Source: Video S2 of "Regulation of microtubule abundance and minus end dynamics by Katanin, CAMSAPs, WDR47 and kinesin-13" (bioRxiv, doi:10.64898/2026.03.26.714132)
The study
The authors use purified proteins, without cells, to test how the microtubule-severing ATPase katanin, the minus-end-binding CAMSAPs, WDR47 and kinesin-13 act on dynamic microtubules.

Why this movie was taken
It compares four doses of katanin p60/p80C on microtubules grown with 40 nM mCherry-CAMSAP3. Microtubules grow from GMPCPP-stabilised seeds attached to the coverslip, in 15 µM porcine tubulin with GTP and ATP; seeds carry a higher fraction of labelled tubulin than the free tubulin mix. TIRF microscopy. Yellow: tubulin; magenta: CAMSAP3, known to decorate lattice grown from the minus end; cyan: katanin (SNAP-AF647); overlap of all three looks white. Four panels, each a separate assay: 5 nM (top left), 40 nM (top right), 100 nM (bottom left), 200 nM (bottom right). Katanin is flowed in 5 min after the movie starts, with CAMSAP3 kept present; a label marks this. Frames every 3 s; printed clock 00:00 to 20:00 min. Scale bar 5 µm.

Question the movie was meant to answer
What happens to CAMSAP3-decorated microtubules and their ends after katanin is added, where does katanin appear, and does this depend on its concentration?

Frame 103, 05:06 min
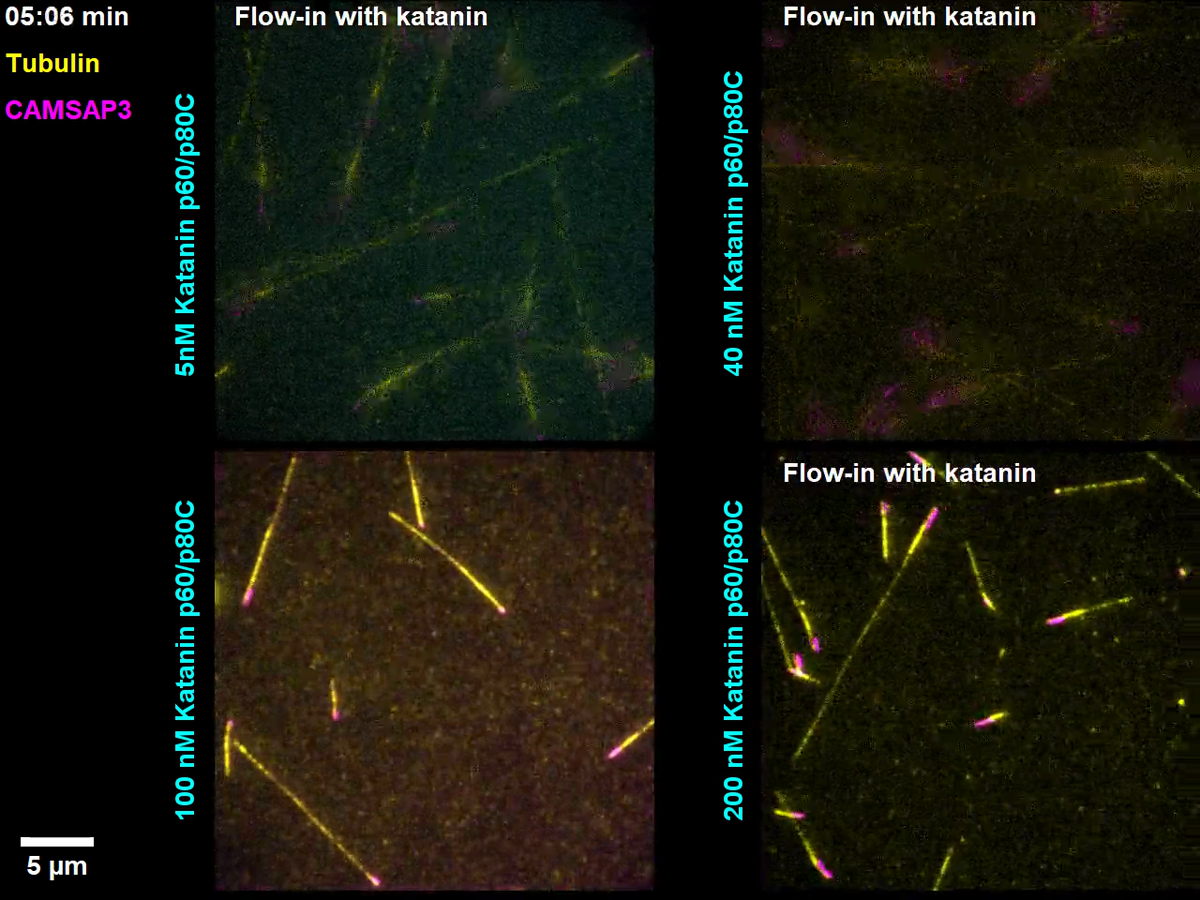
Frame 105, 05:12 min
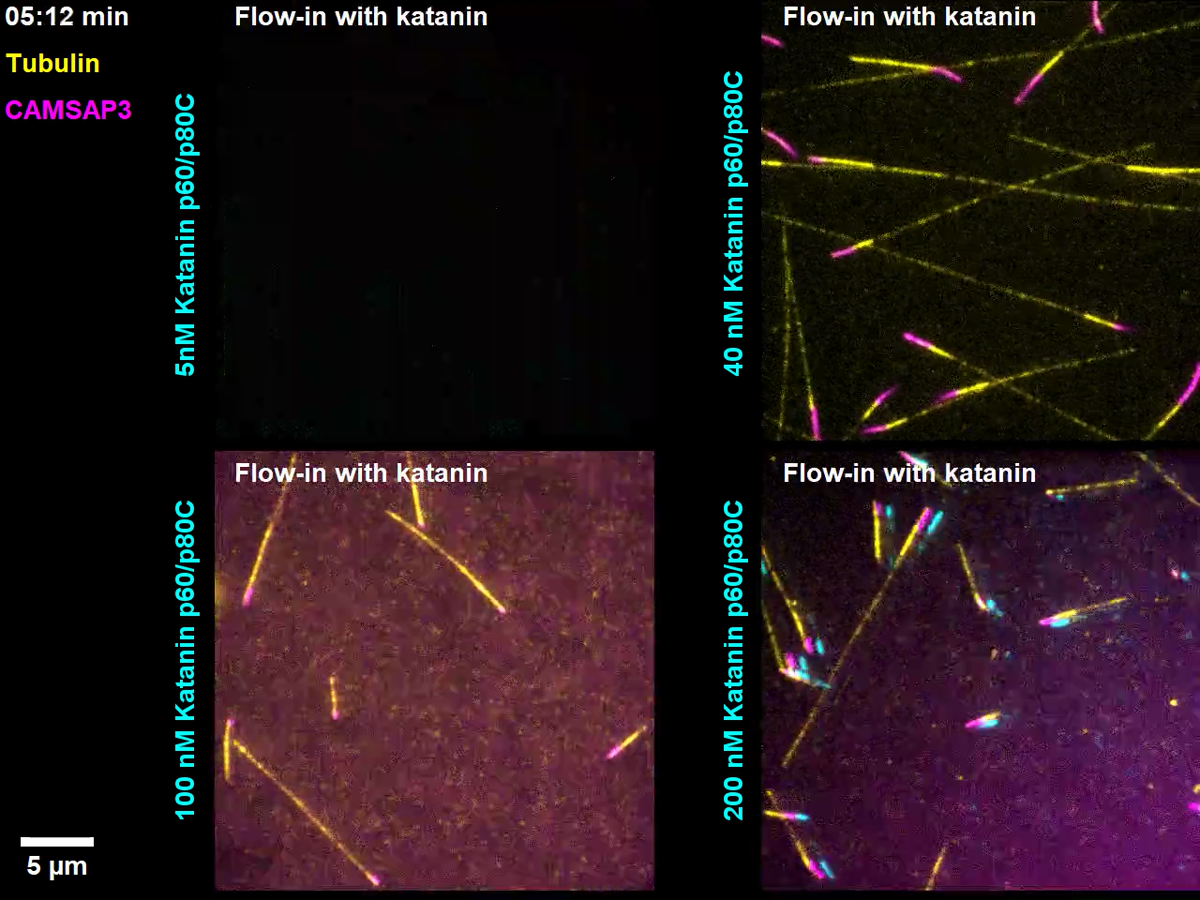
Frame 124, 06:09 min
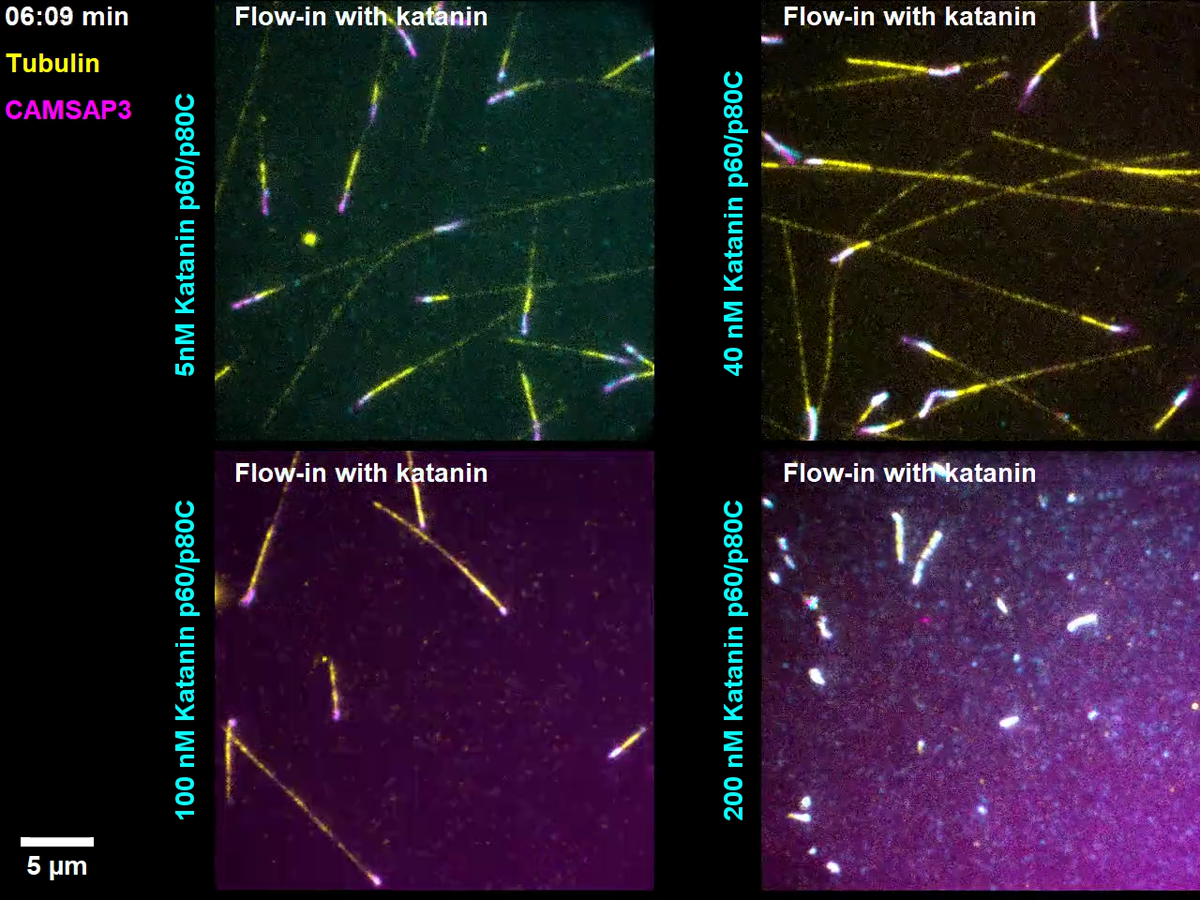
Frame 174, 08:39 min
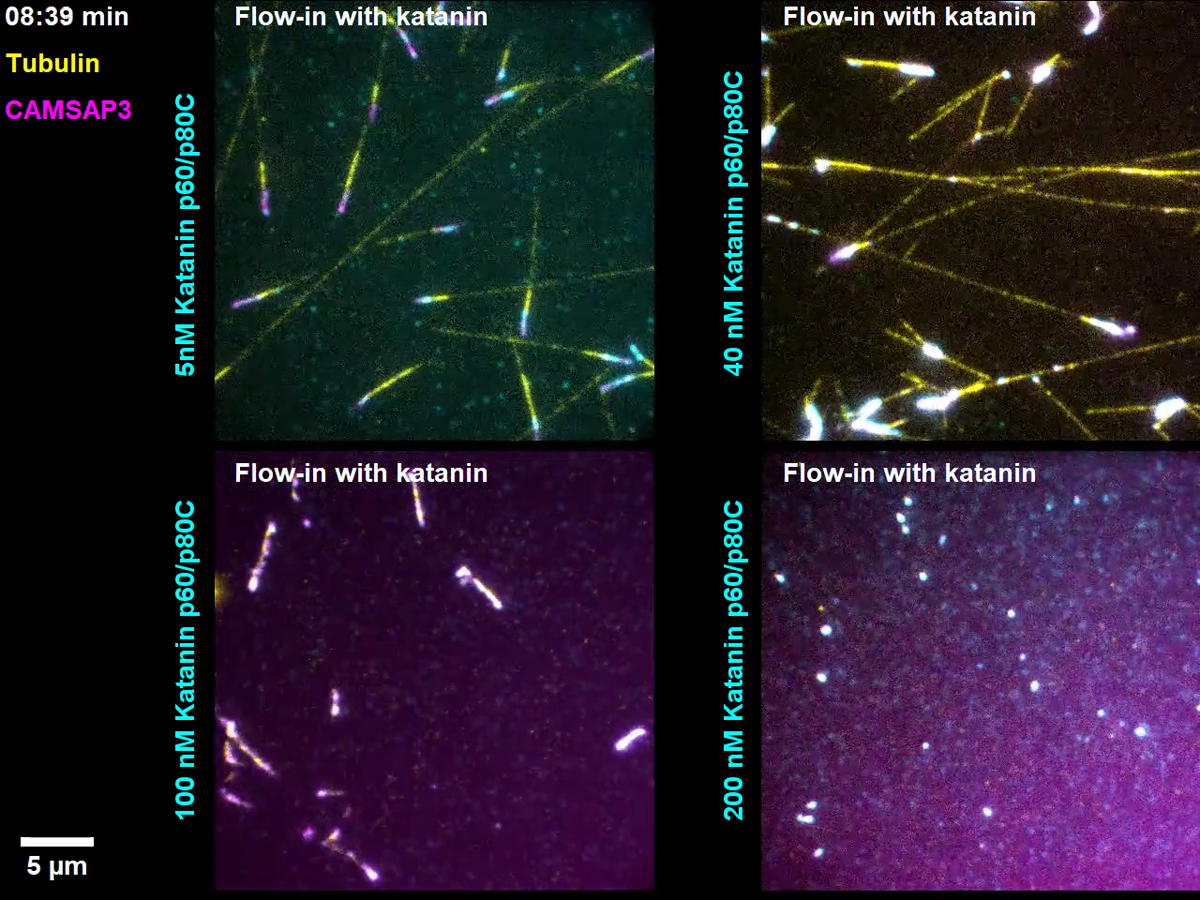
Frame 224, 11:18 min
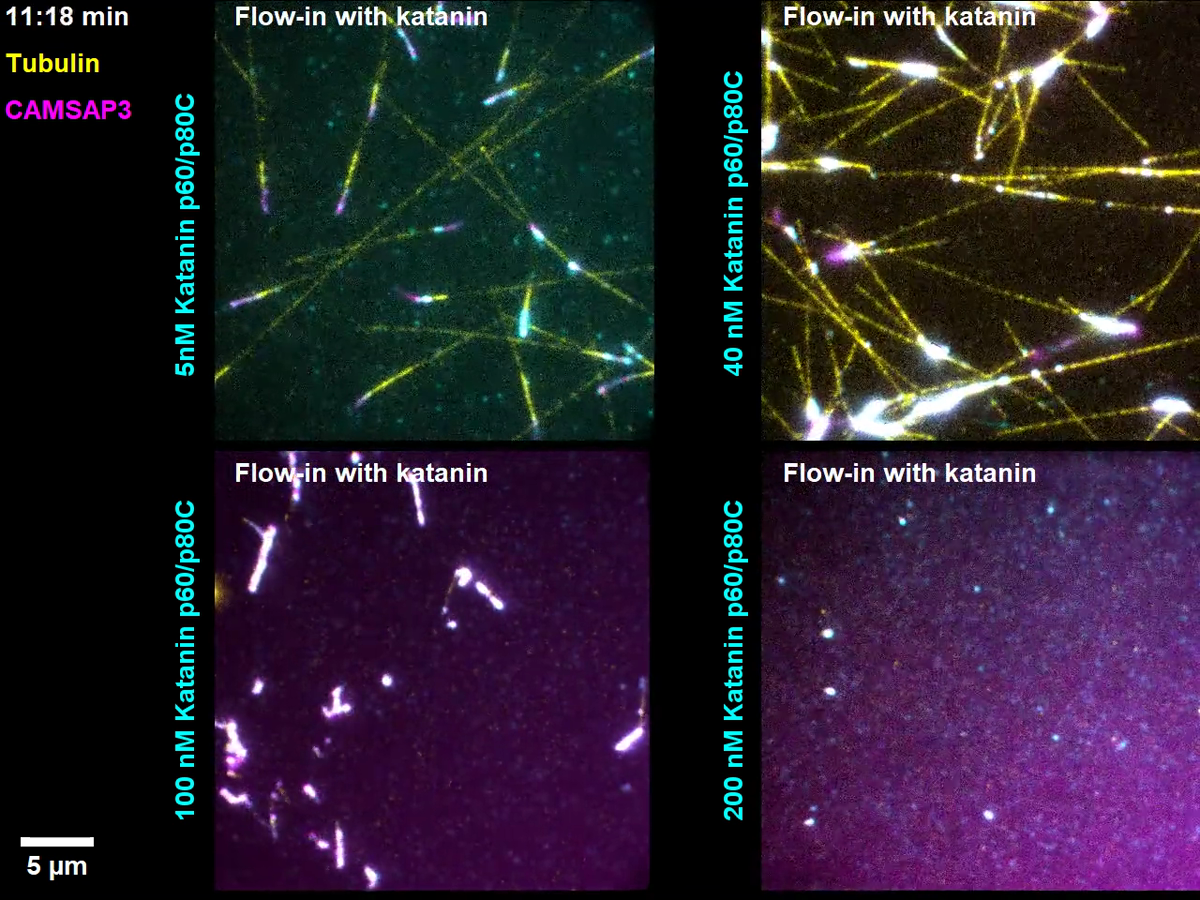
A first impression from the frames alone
A single spot-ended fragment turns into a small aster of several lattices. Seen: the piece with one co-labelled spot first looks like one or two dim lattices meeting at a sharp vertex (frames 148-159). By frames 171-193 several dim lattices diverge from that spot, and by frames 205-216 they form a narrow fan. Severing one filament end to end would give pieces in a line, not several lattices sharing one point. Inference: the spot may nucleate new microtubules, gather minus ends of nearby fragments, or hold short daughters cut near its minus end. This small isolated case is easier to read than the dense clusters.

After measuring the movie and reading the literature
Cut microtubule pieces gather at bright minus-end spots
In one field, two small CAMSAP3-katanin spots gained more microtubules after katanin was added, and 5 of the 6 microtubules noted at them popped into view in a single 3-second frame rather than visibly growing from nothing, but whether they were caught there or had started there out of focus is untested.

Katanin cuts microtubules, and CAMSAP3 protects their minus ends. In this assay the two together multiply microtubules. The first reader saw one spot on a detached piece become an aster.

What could not be tested comes first: these files hold no experiment that separates fragments being caught at a spot from fragments tethered there or growing out of focus.

The event is real but is not one spot. Spot A caps a dim lattice that appears at frame 124. Spot B, the 'sharp vertex', sits at the tip of another lattice. B's upward lattice grows across A's lattices, adding a false ray, and the late right-hand fan belongs mainly to a seed cluster.

After untangling, both spots do gain lattices. Of six lattices noted at the two spots, five go from absent to present within one 3-s frame. A's first lattice then grows at its far end at 2.3 µm/min, over twenty times the minus-end rate in the paper, so the spot is read as the minus end. A second joins at frame 145: tubulin beside the spot rises by about one lattice over 1.5 µm while signal farther out is unchanged. Growth alone cannot do that in 3 s. B's first lattice appears at frame 144 at 1.7 µm, and its second at 164, swinging before it settles. Another appears at A at 193.

Evidence against arrival must be given equal weight. A brief stub on A at frame 136 matches the second lattice's extrapolated start. A sixth lattice, at 202-206, may be gradual. Short stubs are visible at the seed clusters. No source was seen for any of the six.

Video S3 gives one clear case of re-attachment: a coated stretch swings, sticks to a neighbouring lattice and a new microtubule extends from it. Nearby, a coated end folds back on its seed and lattices follow. Katanin alone shows no such shared vertices in the frames sampled.

The best reading is that cut pieces are tethered to or caught by CAMSAP3-katanin minus-end spots and then extend plus ends, about 0.6. Outgrowth from a hidden fragment, about 0.27, is the paper's own account. De novo nucleation, known for micromolar CAMSAP3, is unlikely at 40 nM.

The source already reports brushes from persisting fragments and draws clustered minus ends. What is added is a close look at two spots and one re-attachment. It bears on per-microtubule counts only if capture is confirmed.

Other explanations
1. Outgrowth: a tiny fragment already in the spot grows a new plus end from near zero, out of the TIRF field, then swings down. About 0.27. For: frame-136 stub, zero extrapolated to 136, swinging B2, possible gradual sixth lattice, short stubs at seed clusters. Against: the stub is seen once and not followed from 137 to 144. This is the source paper's own wording.

2. De novo nucleation by a CAMSAP3-katanin focus. About 0.05. For: 1 µM CAMSAP3 promotes asters (PMC9239687). Against: no free asters before katanin at 40 nM CAMSAP3 or in the 5 nM katanin panel. Not tested directly: no seed-free run.

3. Splaying of daughters cut from one filament. About 0.04. At 144-145 the distal A1 signal does not fall when A2 appears; tested for A2 only.

4. Filaments that only cross. True for B1 across A and for the right-hand fan; as the whole account about 0.04, because A2 and B2 meet at the spots.

5. Drift, focus or splice: drift at most 0.3 px, distal signal steady at 144-145. Rejected.

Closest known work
Nearest: the source preprint (opened). Same brushes with clustered minus ends and outgrowth from fragments. Left as new: single-daughter tracing at two spots, the one-frame arrivals (5 of 6), and one clear re-attachment in Video S3.

PMC9239687 (passages opened): CAMSAP2 condensates nucleate asters without severing, and 1 µM CAMSAP3 also promotes asters. Same look; differs in concentration (asters above 250 nM CAMSAP2; here 40 nM CAMSAP3) and in needing katanin here.

Search openings only, not opened: PMC8490363 (katanin makes seeds, CAMSAPs stabilise them, in cilia), PMC8253823 (release-and-capture of microtubules in fly tissue), PMC10940162 (CAMSAPs release microtubules from γ-TuRC in vitro).

Jiang 2017 (katanin-ASPM) and Vemu 2018, cited by the source, were not found or opened.

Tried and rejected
Polar maps and kymographs around both spots looked for zero-length starts: none for A2, B1 or B2, while the same maps show A1's steady growth. They cannot see a lattice outside the TIRF field. They were not run on the seed clusters, where short stubs are visible by eye, nor on the downward lattice at 202-206. Counting ends per spot by CAMSAP3/katanin intensity was abandoned because of saturation. A1's origin is unresolved: a crossing lattice vanishes at 124-125 as A1 appears, with no continuous path. Reading the right-hand fan at 205-216 as spot A's was rejected. Splaying of A1 was rejected on intensity.

